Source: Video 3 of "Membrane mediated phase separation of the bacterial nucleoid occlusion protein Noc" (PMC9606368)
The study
The authors purify Noc, a ParB-like protein that binds DNA, CTP and membranes, and test in cell-free experiments how buffer, CTP and lipid membranes affect its physical state and organisation. There are no living cells in these samples.

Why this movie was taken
The file has no descriptive caption, so its exact place is unsure. It is most likely a time series of Noc on a flat supported lipid bilayer (in those experiments DOPC:DOPG, 8 or 16 µM Noc, potassium glutamate buffer, with or without CTP), but it could be Noc in bulk solution. Green is Noc labelled with Atto488; unlabelled regions are dark. It is a single confocal panel, 512 by 512 pixels, 99 frames. Scale bar 50 µm. The printed clock runs from 00:00 to 03:16, two units of its last field per frame on average; whether it reads hours:minutes or minutes:seconds is not stated.

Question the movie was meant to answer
How is the labelled protein distributed across the field, and does the size, shape, number or area of the green regions change with time?

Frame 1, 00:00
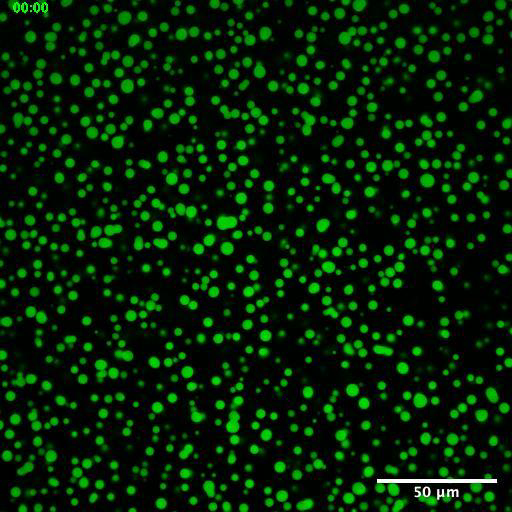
Noc has already separated into a protein-rich phase and a protein-poor surrounding. The Atto488 label is concentrated in hundreds of mostly round bodies, about 2 to 6 µm across, with little signal between them. Bodies of different size are similarly bright and evenly filled, as expected if each holds Noc at about the same density. Rounding suggests surface tension and therefore liquid, whereas a rigid aggregate would usually be ragged.

In *Bacillus subtilis*, Noc loads at its DNA binding sites, closes into a sliding clamp when it binds CTP, and exposes an amphipathic helix that anchors it to the membrane. The resulting DNA–membrane complexes help keep the division machinery off the chromosome. Here only purified protein remains, probably over a DOPC:DOPG bilayer, so the test is how far Noc organises itself through its own weak contacts and lipid binding.

Some bodies form doublets, dumbbells or short chains. These could be droplets caught while fusing, or merely touching; one frame cannot decide. Faint, blurred bodies probably lie outside the focal plane, so some droplets may still be settling. If the bodies are liquid and wet the membrane, they should merge, relax and perhaps spread; arrested, gel-like ones should keep these shapes.

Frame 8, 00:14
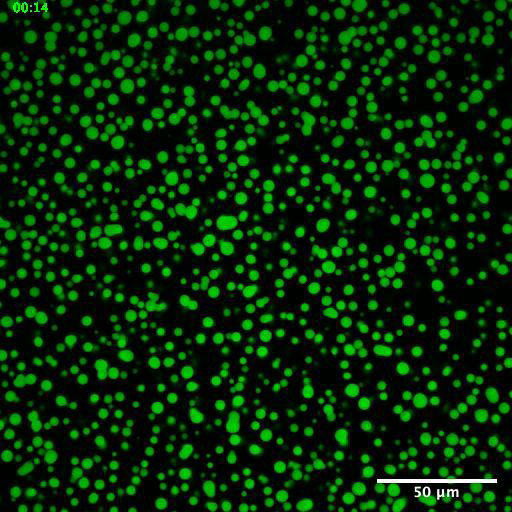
Noc droplets are fusing, while more droplets arrive from the solution above. The large doublet near the centre has filled in its waist to become a smooth capsule, and a neighbouring pair of separate bodies has become one rod. This supports a liquid: surface tension draws protein into the neck to reduce interface area. Bodies that were already elongated at the start are also rounding; medium-sized ones shorten from about 1.8 to 1.4 times as long as wide, so Noc flows through whole bodies as well as necks. The large capsule rounds more slowly, as expected if viscous flow takes longer over larger distances, although contact with the surface may also resist it.

Most droplets hold their positions, so they are probably stuck to the bilayer or chamber floor. The count rises from about 690 to 770 despite fusion, because gaps are filling with new bodies, some first blurred and then sharper, which fits sedimentation into the focal plane better than nucleation in place. Some newcomers land against resident droplets, creating new contacts. Isolated residents also widen by about 7% in radius, so they are gaining protein, flattening, or being cut nearer their middle. These images alone cannot show whether lipid binding or CTP contributes.

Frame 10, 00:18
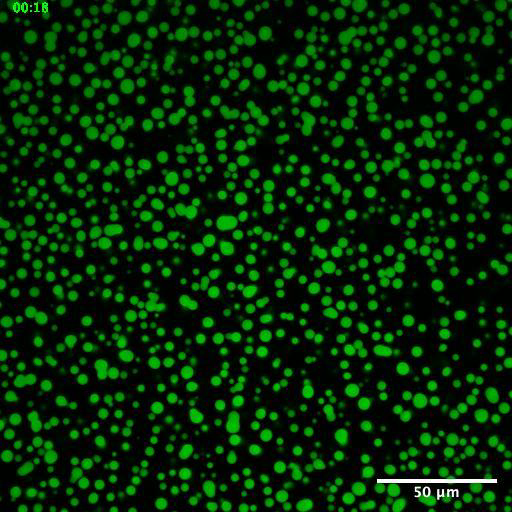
The Noc droplets are now mostly holding their arrangement, with a few contacts still maturing and a slow supply of new bodies. Near the upper left, two touching droplets have joined into one upright body. A notched doublet just left of centre has partly filled its waist, so protein is still flowing into necks. The large central capsule and several other elongated products have barely rounded. Necks therefore seem to fill faster than whole bodies relax, which fits viscous Noc or droplets pinned by the surface beneath; shape alone cannot separate the two.

Small, blurred bodies keep appearing in the gaps, including a loose group in the upper left, while established droplets stay put. This again favours settling from above, followed by fusion only where a newcomer lands against a neighbour. The slight dimming, strongest toward the top, comes without shrinkage, so it more likely reflects focus or bleaching than Noc leaving the droplets.

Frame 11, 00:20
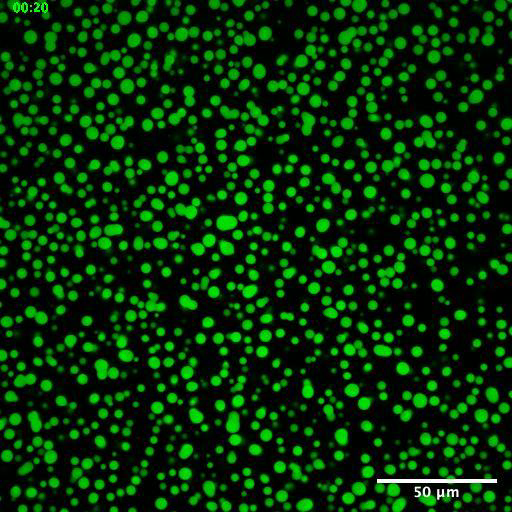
The Noc droplets are nearly static over this short interval, with only a few local contacts advancing. Below the centre, a faint small body above a larger droplet has sharpened and now joins it as a pear shape. This looks like a newcomer settling onto a resident and starting to fuse, although sharper focus alone could make the contact clearer. Near the lower left edge, a stepped pair has become a smoother elongated body, as expected if surface tension is drawing protein into the neck. The large central capsule and the notched doublet below it have hardly changed, so rounding of whole bodies remains much slower than growth of the best necks.

The Atto488 signal has recovered across the field without matching growth of the droplets. That rules out bleaching as the main cause of the earlier dimming; focus or illumination fluctuation is more likely, and Noc content probably did not change.

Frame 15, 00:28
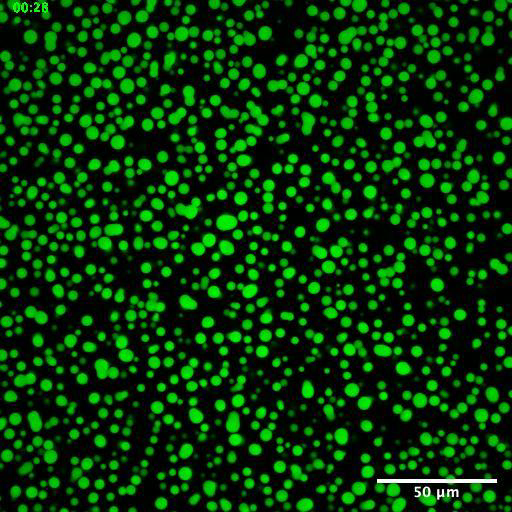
Noc droplets that were already joined are relaxing into smoother single bodies, so the protein is still flowing. The pear-shaped pair below the centre has drawn its small cap into the larger droplet and is now egg-shaped, which confirms real fusion rather than a contact that merely came into focus. To its upper left, a bilobed body has lost most of its notch. The large central capsule is now more oval, so whole bodies are also relaxing, the larger ones more slowly. Surface tension probably drives this, with viscosity or surface adhesion setting the pace.

Nearness does not guarantee rapid merging: below the egg-shaped body and to its left, an elongated droplet and the round one under it keep a clear dark boundary. They are probably still held slightly apart, although they could lie at different heights. Small bodies continue to appear in gaps while residents hold position, again consistent with settling. Droplets show no obvious spreading into a film, even if a bilayer lies beneath.

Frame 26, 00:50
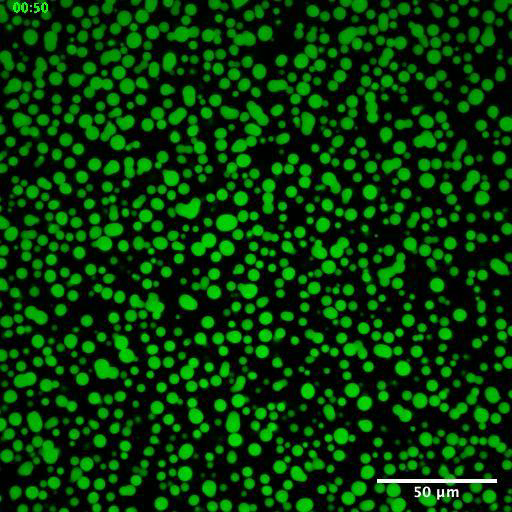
Noc droplets are now spreading their outlines toward one another and joining, so compact droplets and longer chains coexist. Isolated droplets that have not visibly fused grow about 9% in radius over this interval while their centres stay put, which closes the gaps between neighbours. They may be collecting Noc from the solution or from droplets too small to see, or flattening on the surface beneath; one optical section cannot give volume. New bodies still appear, but unions now slightly outnumber them and the count begins to fall.

Many unions involve several droplets. To the right of centre, a cluster has become one bent, irregular body; in the upper right, a vertical row has linked into a chain; and left of centre, a lobed group has smoothed into a heart shape. The egg-shaped body below the centre has become almost circular, showing that a small merged body can relax completely, whereas the central oval and the capsule at lower centre remain elongated, as expected for slower flow over larger distances or for edges held by the surface. The dark boundary between the elongated and round droplets at lower centre has partly filled, so that gap is closing. The label dimmed abruptly early on without shrinkage, so Noc loss is unlikely.

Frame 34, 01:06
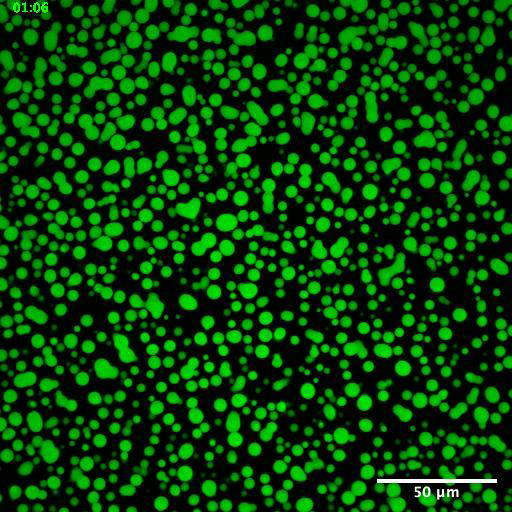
Noc droplets that already touch are now widening their shared necks, and neighbours meet as their edges advance, so fusion does not depend only on newcomers bridging gaps. Two large droplets just below and left of the central oval, in contact from the start of the interval, now form a dumbbell with a slightly fuller waist. A stacked pair at lower left has likewise lost some of its notch. At lower centre, the dark boundary between the elongated and round droplets has faded to a slight dip, so this contact has nearly closed. Isolated droplets widen by a further 2 to 4% in radius, less than before, and fewer new bodies arrive.

Surface tension reshapes the products unevenly. The vertical chain in the upper right has lost its lobes and become a smooth rod, only slightly shorter than before. The heart-shaped body, the bent cluster to the right and the central oval also change little. Noc therefore flows locally, while viscosity or surface adhesion slows rounding of the whole body. Because the gaps closed gradually rather than suddenly, these images give no direct sign of droplets pressed together and waiting to fuse.

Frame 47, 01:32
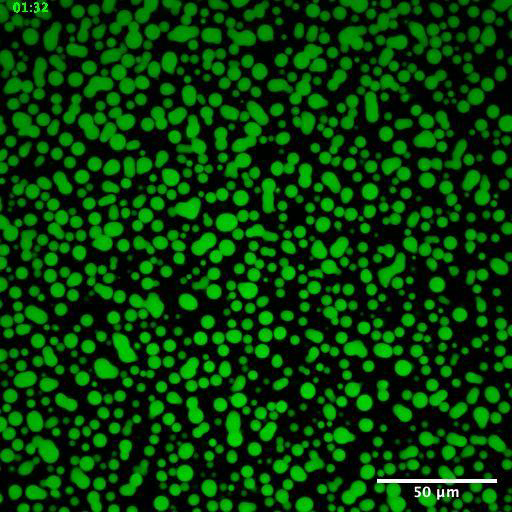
Noc droplets keep coalescing, and the slow contact at lower centre has now closed. The elongated and round droplets there have joined into one body with a shallow waist. The dip in label between them had been fading over several notes and disappears smoothly here, as expected if their edges crept together. Drainage of protein-poor fluid may have contributed, but no sudden opening marks it. Elsewhere isolated droplets still widen by about 5% in radius, and many neighbours meet without moving, so the count falls from about 760 to 700.

Once a neck opens, Noc flows into it. The dumbbell beside the central oval has become a smooth capsule, the three-lobed chain above and to its right is now nearly a straight bar, and the long body at lower left has lost most of its notch. The heart-shaped body has gained a tail by joining a small neighbour. Yet the upper-right rod and the bent cluster have hardly shortened. Such persistence of smooth, elongated shapes would fit edges held by the surface, but very viscous Noc could look the same.

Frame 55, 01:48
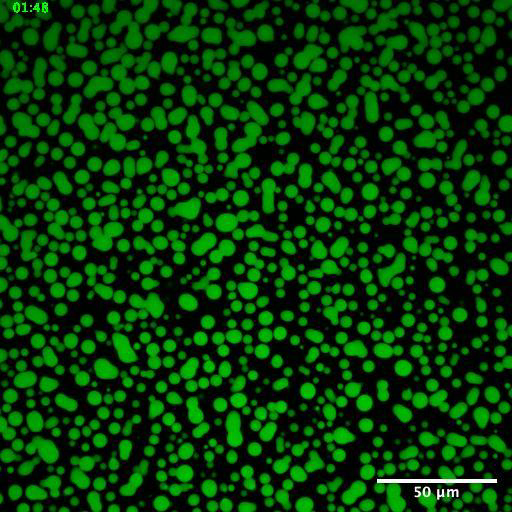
Noc is coarsening by neighbour-to-neighbour fusion, with little sign of protein moving from small droplets to large ones through the solution. Small isolated droplets beside the heart-shaped body do not shrink next to much larger neighbours, and across the field small and large droplets alike widen slightly, so Ostwald ripening, in which large droplets grow as small ones dissolve, is at most slow here. Instead, residents that were already touching join: the round droplet below the central oval and its smaller neighbour now form a lopsided dumbbell, a pair farther left has opened a broad neck, and two elongated bodies above the centre have become one bent body. Very few new bodies arrive.

Once joined, Noc flows into the necks. The pair at lower centre that closed so gradually has lost more of its waist and is now a long capsule. The upper-right rod and the heart-shaped body barely change, again fitting slow flow or surface pinning. The fading Atto488 signal, strongest toward the top, comes without droplet shrinkage, so it does not indicate Noc dissolving.

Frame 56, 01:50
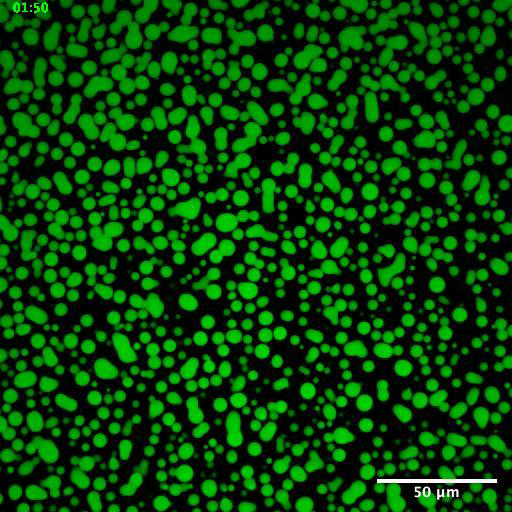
The Noc droplets did not visibly rearrange over this single time step. The newest unions keep their shapes: the lopsided dumbbell below the central oval still has its notch, and the bent body above the centre has not straightened. Reshaping of these products therefore takes clearly longer than one step, as expected for viscous Noc or for edges held by the surface beneath. The small pair of droplets beside the central oval abuts it, with a slight dip in label still marking the contact, so the oval has not yet drawn the pair in.

The Atto488 signal has jumped back up across the whole field while edges become sharper and some hairline gaps between neighbours reappear. Bleaching cannot reverse like this, and fresh protein condensing into the droplets should have enlarged them. Such jumps have recurred at regular five-frame steps, so this is probably the microscope refocusing; the reopened gaps are not droplets separating.

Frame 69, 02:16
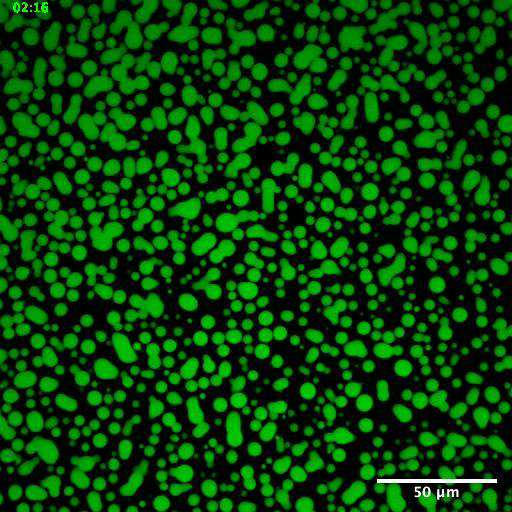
Noc coarsening is now producing branched and tailed bodies, because new necks open faster than surface tension can round what they join. The contact between the central oval and the small pair beside it has broadened into an open neck, and the oval now carries the pair as a beaded tail. Small droplets have higher internal pressure and should empty into the larger body, yet the tail persists to the end of the interval. The cap of the egg-shaped body was absorbed more quickly early on. Size alone does not explain this: elongated bodies of 23 to 38 µm² lose far less of their elongation per unit time now than bodies of the same size did around 00:14 to 00:28. Surface pinning, or perhaps Noc becoming more viscous with age, is therefore probably slowing the flow.

Noc still flows locally: the lopsided dumbbell below the oval has lost much of its notch. Elsewhere, a cluster in the upper left has linked into one bent body, and two stacked bodies at lower left of centre have become one long one. The upper-right rod and many isolated small droplets hardly change, and almost no new bodies arrive, so fusion of resident neighbours remains the main coarsening route.

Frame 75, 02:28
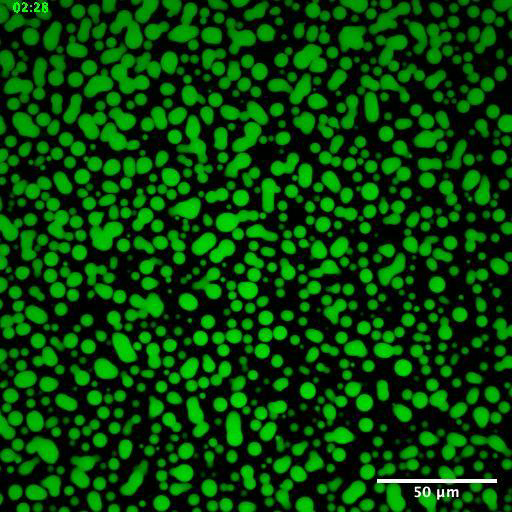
The Noc droplets are close to a standstill over this short interval, with very few new fusions. The central oval's tail keeps the same neck and still projects, so it is not draining measurably into the oval, even though surface tension should pull it in. The bent body in the upper left and the upper-right rod also keep their shapes, and the capsule just below the oval has at most a slightly shallower waist. Reshaping of the larger products has therefore become slow. Viscosity rising with age or edges held by the surface beneath would both do this; the images do not separate them, and so short a pause does not show that the droplets have set solid.

Isolated droplets keep their positions and do not shrink beyond the small apparent narrowing that sharper focus gives all of them, so there is no sign of rapid Ostwald ripening. The Atto488 signal dips and then recovers while edges sharpen, and narrow gaps between some neighbours become visible again. That is the behaviour of a focus change rather than of Noc leaving and re-entering the droplets.

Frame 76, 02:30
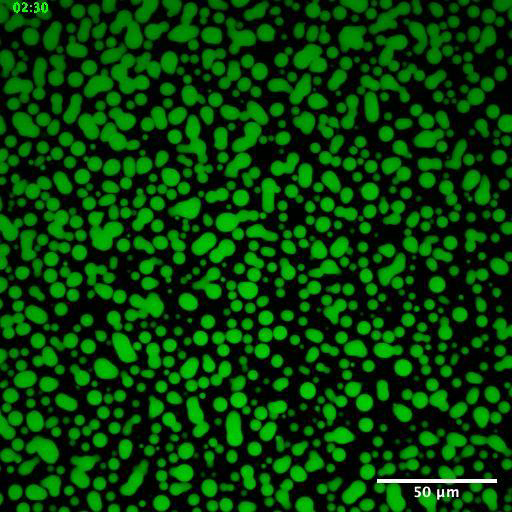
The Noc droplets did not visibly fuse or reshape over this single step. The central oval keeps its lobed tail, the small droplet at the tail's tip stays separate, and the upright bar above and to its right still carries a small side bud. Surface tension should act fastest on such tightly curved features, so their persistence means that even local flow takes longer than one step at this stage. Viscous Noc or edges pinned to the surface beneath would both do this, and so short an interval cannot show that the droplets have set solid.

The Atto488 signal has dimmed across the field, while large and tiny droplets alike keep their size and outlines. Noc dissolving should have shrunk the smallest droplets first, so this is probably another illumination or focus fluctuation rather than a change in how much protein is condensed.

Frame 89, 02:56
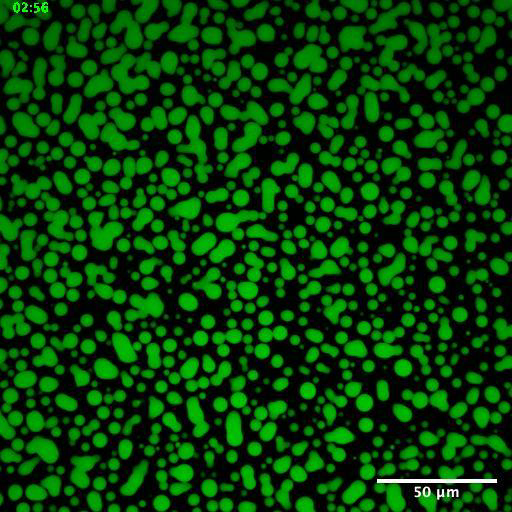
Noc keeps coarsening through small fusions between neighbours, and new links still form faster than the joined bodies can round. Left of the field, a cluster of separate droplets has linked into a beaded chain. Nearby, a small droplet has joined the rim of a large lobed body, and to the right of centre two close pairs have each become one elongated body. Because the droplets hardly move and almost no new bodies arrive, contact probably comes from small shape changes or slight spreading at their edges; isolated droplets widen by only about 1% in radius over this interval.

Noc still flows once joined: near the bottom, a notched pair has smoothed into a capsule. The central oval's tail is slightly less beaded but has not drained, and the droplet at its tip now appears attached. The upper-right rod has not shortened, while many isolated small droplets persist at nearly unchanged size. The protein is therefore still fluid late in the movie, with whole-body rounding held back by viscosity, surface pinning or both.

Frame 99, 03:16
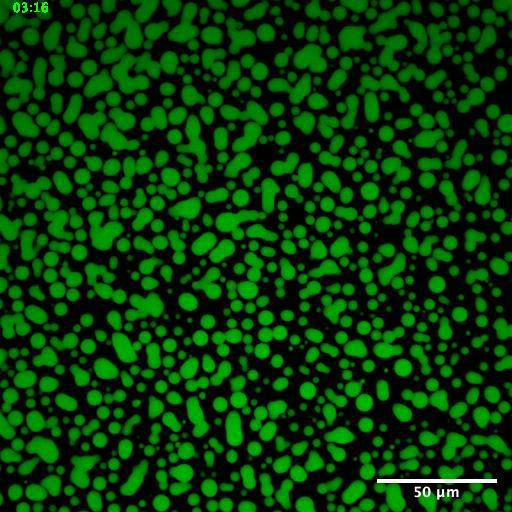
Noc is still coarsening at the end of the movie, but only through scattered local fusions. In the upper left, two neighbouring droplets have opened a broad neck and become one lobed body. Just below and left of them, a beaded, tailed body has smoothed into a tapered one. The central oval's tail is also more even and its tip droplet is now continuous with it, yet the tail still has not drained into the oval. Surface tension is therefore still moving protein over short distances, so the droplets have not set solid.

The upper-right rod and the heart-shaped body keep their overall shapes, and small isolated droplets persist beside large ones. Over the whole movie arrivals first raised the count from about 690 to just over 800; fusion then lowered it to about 570, leaving larger and more irregular bodies. Labelled area rose from about 14% to 39% of the field, partly because unfused droplets also widened, with no sign of a continuous film. Large bodies did shorten slowly after they formed, so their shapes are not completely fixed; rising viscosity and surface pinning both remain possible. The final Atto488 dimming comes without shrinkage, so it does not report Noc dissolving. The role of CTP or lipid cannot be judged without a comparison sample.

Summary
Purified Noc behaves as a slow-flowing liquid phase that grows coarser mainly by fusion of neighbours. At 00:00 it had already condensed into mostly round, similarly bright droplets, with little label between them. By 00:28 many more had filled the gaps, often blurred before sharpening, so they probably settled from solution. Early fusion products could relax: a pear-shaped pair seen at 00:20 was nearly circular by 00:50, and the central doublet became an oval.

Residents barely moved, but droplets that had not visibly fused also widened, quickly at first and then less. Their edges crept together, so by 01:32 necks had opened between many neighbours, including a lower-centre pair whose dark gap had closed gradually. From then to 03:16, fusion made bent, branched and tailed bodies. Surface tension smoothed their necks, but whole bodies rounded very slowly, because Noc is viscous, stiffens with age, or is held by the surface below. Small droplets persisted beside large ones, and no continuous film formed. Repeated dimming and recovery of Atto488 came in regular five-frame steps with matching blur, so it reports refocusing rather than Noc loss.

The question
The movie answers the descriptive question clearly and the mechanism only partly. Labelled Noc sits in many separate bodies throughout the field. Their number rises from about 690 at 00:00 to just over 800 near 00:32, then falls to about 570 at 03:16. Median diameter grows from about 3.2 to 5.0 µm, and covered area from about 14% to 34% by 01:32 and 39% at the end; focus shifts change single area values by a percentage point or so. Shapes go from round to elongated and branched (compare 00:00, 01:32, 02:28 and 03:16). One optical section cannot give volume. Without a comparison sample, or certainty about the clock units and bilayer, the movie cannot assign these changes to CTP or lipid.

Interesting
Early products rounded, but later ones hardly did. This is not only size: elongated bodies of matched footprint lost their excess length roughly ten times faster in the first 00:28 than after 02:30. Some late bodies are slow survivors, so the factor is rough. Noc may become more viscous with age, or grip the surface more tightly. I am fairly sure of the slowing, not its cause. Photobleaching recovery at several ages, and fusion on passivated glass, charged bilayers and with Noc lacking its membrane helix, would separate these.

Isolated droplets widened without visible fusion, by about 16% in radius between equally sharp frames at 00:40 and 02:28, small and large alike. They may collect Noc from solution, flatten on the surface, or be cut nearer their middle. In another movie of this paper Noc bodies flatten against a circular outline, probably a vesicle, so spreading is plausible. Fast three-dimensional imaging would show whether height falls as width grows.

Small droplets persist beside large ones and do not shrink, so exchange through solution is probably too slow to drive ripening. I am fairly sure they persist, less sure why. Mixing two dye-labelled Noc populations would measure exchange.

